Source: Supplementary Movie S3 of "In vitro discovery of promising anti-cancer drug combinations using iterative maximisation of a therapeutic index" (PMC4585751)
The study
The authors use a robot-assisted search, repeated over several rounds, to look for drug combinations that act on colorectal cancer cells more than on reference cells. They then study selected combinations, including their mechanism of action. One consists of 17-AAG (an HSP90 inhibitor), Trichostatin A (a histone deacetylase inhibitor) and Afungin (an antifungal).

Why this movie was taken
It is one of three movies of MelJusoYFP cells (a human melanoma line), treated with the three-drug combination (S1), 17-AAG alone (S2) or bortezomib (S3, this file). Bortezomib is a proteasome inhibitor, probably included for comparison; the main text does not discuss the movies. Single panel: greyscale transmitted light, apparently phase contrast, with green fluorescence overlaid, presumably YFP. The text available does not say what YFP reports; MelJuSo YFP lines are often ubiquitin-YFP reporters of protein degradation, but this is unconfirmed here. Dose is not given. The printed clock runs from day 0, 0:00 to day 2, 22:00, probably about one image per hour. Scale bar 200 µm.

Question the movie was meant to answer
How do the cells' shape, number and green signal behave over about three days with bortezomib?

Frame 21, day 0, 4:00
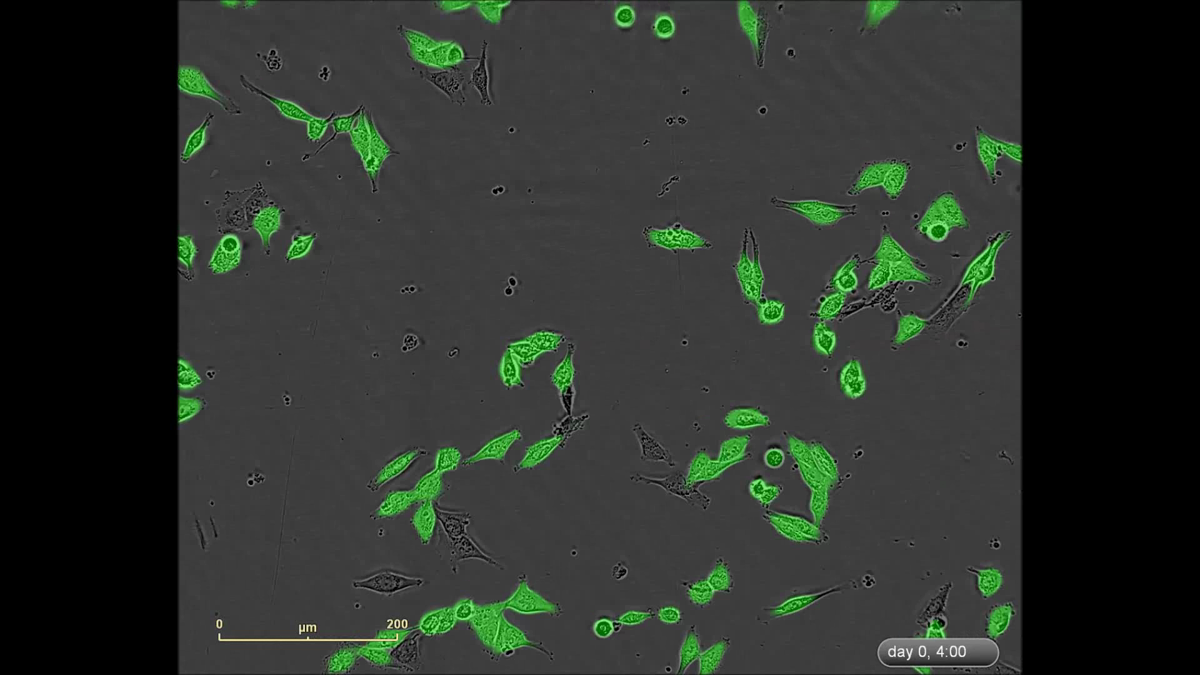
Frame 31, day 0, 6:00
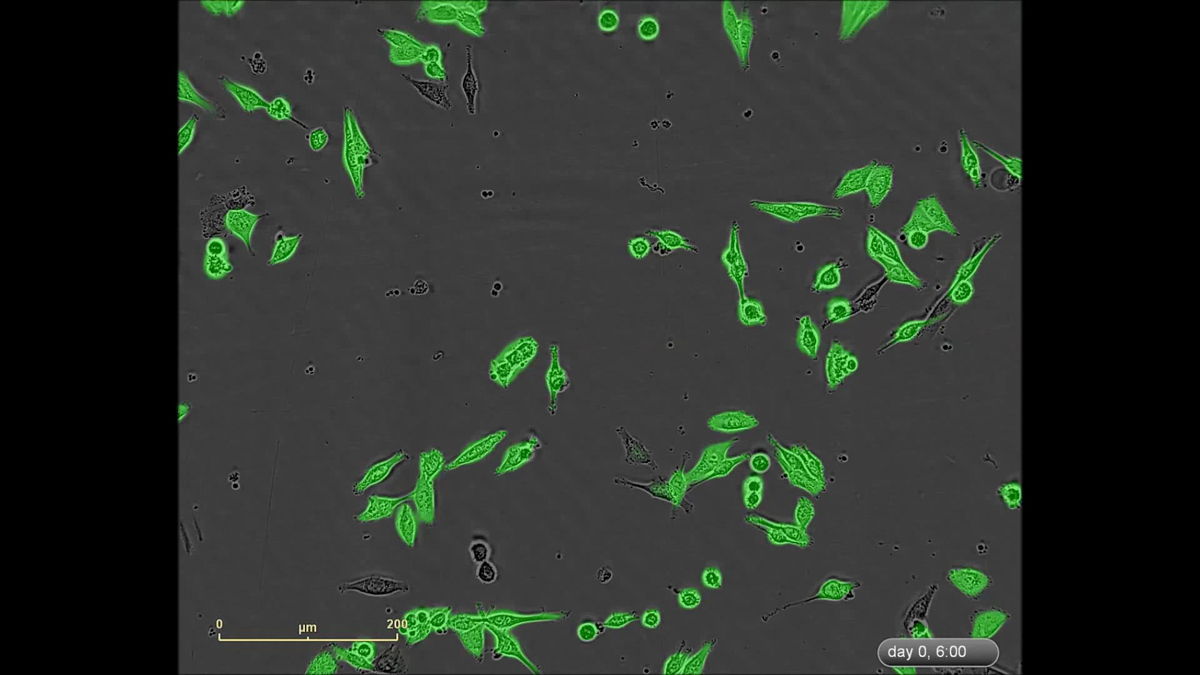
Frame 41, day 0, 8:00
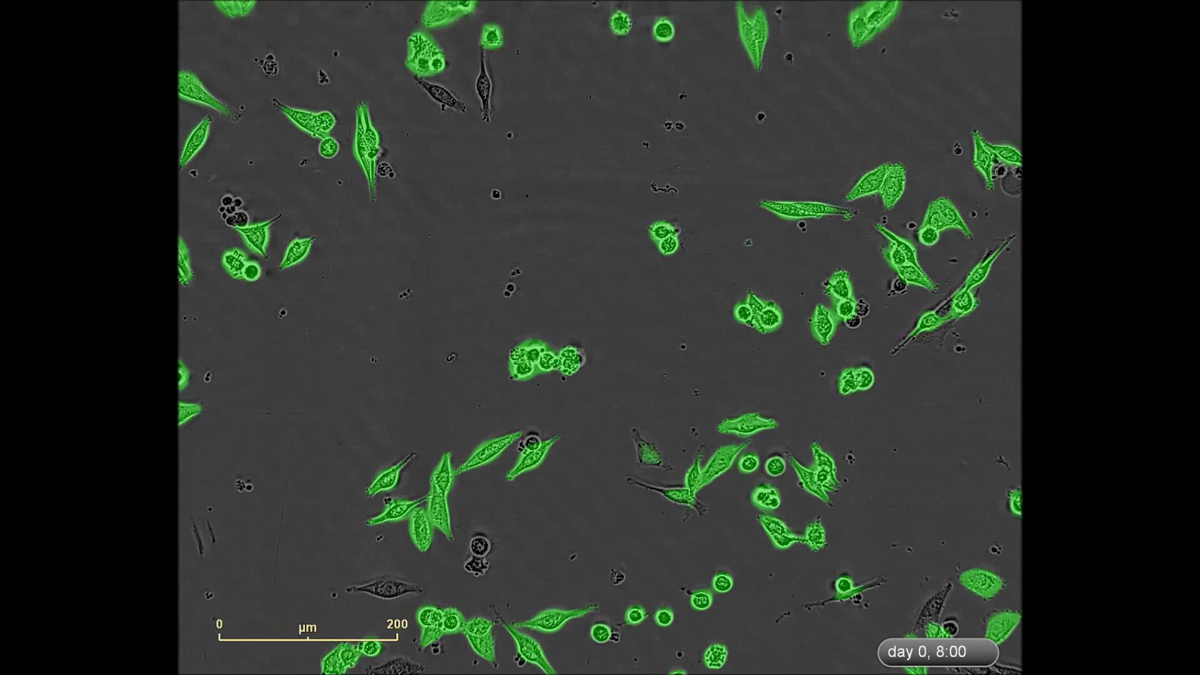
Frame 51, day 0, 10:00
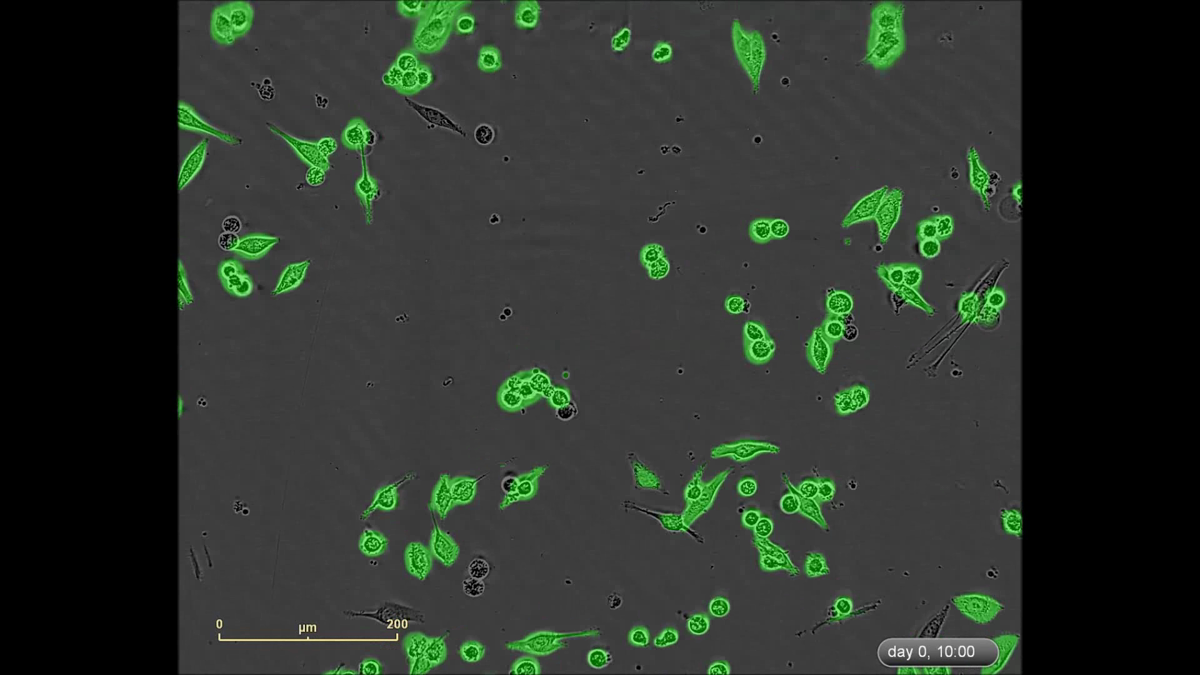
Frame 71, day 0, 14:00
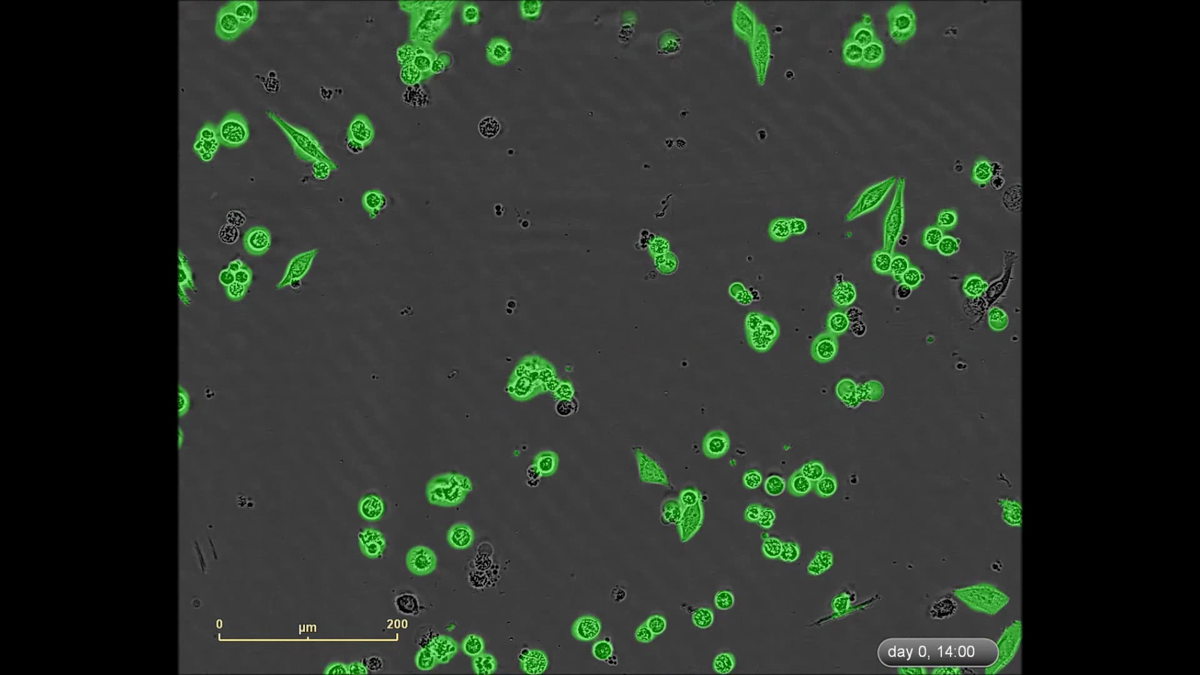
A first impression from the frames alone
Neighbours that round together, possibly sisters, meet opposite ends: one crumbles, the other stays sealed to the end of the movie. Sampled images let the pair be followed back. Overlapping flat cells gain YFP by 2-4 h, appear as two spheres by 6 h, and stay side by side until about day 1, 2:00. One then crumbles to mostly dark debris by day 1, 6:00 with no balloon sampled. The other is the bright round cell that still holds YFP at day 2, 22:00, about 40 h later. Same place, drug exposure and rounding time, yet very different membrane fates. Sisterhood is a guess, but this is the closest matched comparison in the field, and the notes treat the two cells separately. Unequal inheritance or cell-to-cell noise in death proteins (gasdermin E, NINJ1, caspases) could be responsible.

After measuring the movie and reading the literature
Two neighbouring dying cells empty at different times
Two melanoma cells that lay side by side and rounded up within the same two hours under bortezomib later differed, one breaking up and losing its green signal by 28 hours while the other swelled slightly and was still green at 70 hours, but other neighbours also differ and this cell is simply the slowest of the 28 scored.

What cannot be tested comes first: whether the two cells are sisters, whether either membrane was sealed, and which proteins were involved. No division, permeability dye or marker is recorded.

The pair itself is real, as one pair in one movie. The file contains 36 images taken every 2 h. After removing stage jumps, two flat, touching cells near the bottom turn green by 2 h, are round by 6 h, and stay as two close spheres until 26 h. Their green areas rise and fall together (419 and 449 px at 26 h). At 28 h the left cell is dark granules with one small green bleb; the right cell is still a full green disc at 70 h. The spheres lie close with a gap for most of the time, rather than touching throughout.

'Sealed' goes beyond the pixels. At about 34-38 h the surviving disc loses its bright halo and dark interior, is larger than at 12-22 h, and its dense material later moves aside. Ballooned cells elsewhere in the field look similar while green, so I infer a dead or dying, mildly swollen body. The green overlay is clipped, so it could have lost much YFP unnoticed.

Is it a privileged comparison? I compared 14 neighbour pairs. By hand, 5 of the 13 others differ by 10 h or more (4-6 of 13 by an area measure), one by about 24 h, none by 42 h. Neighbours were not detectably more alike than randomly paired cells (7.4 v 8.8 h, p 0.18; area measure p 0.15-0.33). The direction does lean towards likeness, and 13 pairs cannot exclude a modest effect. A first automatic count gave strong likeness (p 0.001); I discarded it because lost cells borrowed their neighbours' signal.

The large gap arises because one member is the slowest of 28 cells: paired with any of the other 27, it would differ by 42 h or more in 14. Other large green bodies last to about 48, 50 and 56 h. Against a simple tail, the cell outlasts the next slowest scored by at least 12 h.

Published sisters have correlated death times, which gives unequal inheritance little support here. Gasdermin E and NINJ1 influence late leakage in other systems, but nothing in this movie bears on them.

The paper uses the movie as a positive control, saying only that bortezomib made the cells green. The other two movies have almost no YFP. Separation of death from lysis and spread in death time are known. This is a clear but ordinary instance; testing more needs unclipped YFP, a permeability dye and recorded lineage.

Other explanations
(1) B stays green because YFP is aggregated or cross-linked, or because clipping hides a large loss, rather than because its membrane is sealed. FOR: overlay clipped; many collapsed cells keep green clumps to 70 h. AGAINST: B is green across its disc, unlike clumps. About 30% as a contributor; compatible with the main explanation. (2) Sisters with unequal death proteins. FOR: touching, similar size, rounded within the same 2 h. AGAINST: no lineage or marker, and published sisters tend to die together. About 10%; untested. (3) Different death modes (break-up without balloon v swelling without rupture). FOR: shapes differ. AGAINST: a balloon lasting under 2 h would be missed; one pair. About 25%. (4) B came from elsewhere or the frames are spliced: excluded by the registered series. (5) B is alive. FOR: it keeps a round, fully green outline. AGAINST: halo lost, swollen, eccentric dark mass, no spreading for 64 h. About 7%. Rivals overlap, so the figures do not sum to 100.

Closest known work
Nearest: PMC6303304 (passages opened): time-to-death under vincristine correlates between sisters (r=0.54) but not between unrelated cells (r=0.05, synchronised population). Same: pairwise comparison of death timing under a cancer drug, unrelated cells unmatched. Differs: leukaemia cells, other drug, known sisters, death rather than late loss of a reporter. PMC4207462 (passages opened): models data where young sisters die almost synchronously under TRAIL+cycloheximide and diverge with time. PMC5682879 (passages opened): death and lysis are separable in pyroptotic macrophages, and GFP can leave through pores before lysis. PMC10657445 (passages opened): NINJ1 loss lowers LDH release but not Sytox entry in secondary necrosis. PMC8720079 (passages opened): heterogeneous dextran release in secondary necrosis. PMC12779560 (abstract only): ballooned cells when rupture is blocked. Left as new: only the instance, one pair with a gap of at least 42 h under bortezomib in MelJuSo-YFP. No paper on neighbour differences in leak time under bortezomib turned up in 9 searches.

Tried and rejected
First automatic loss times (43 peaks, 8 pairs) gave neighbours as MORE alike than chance (5.5 v 17.3 h, p 0.001), which goes against the reading here. Rejected because the search window lets a lost cell borrow its neighbour's signal, green debris counts as unlost, and A was outside the selection. With exclusive territories the effect is no longer significant, although the direction remains. Texture correlation as a life/death test: 0.3-0.9 for both B and debris A, not informative. Green brightness as YFP amount: clipped. Lineage: the first image already shows two flat cells. Correction to my first version: 4, not 5, of the other 12 original pairs differ by 10 h or more; 5 of 13 after adding the (562,638)/(569,658) pair. That pair was added because it was already known to be discordant, which biases the count upward.

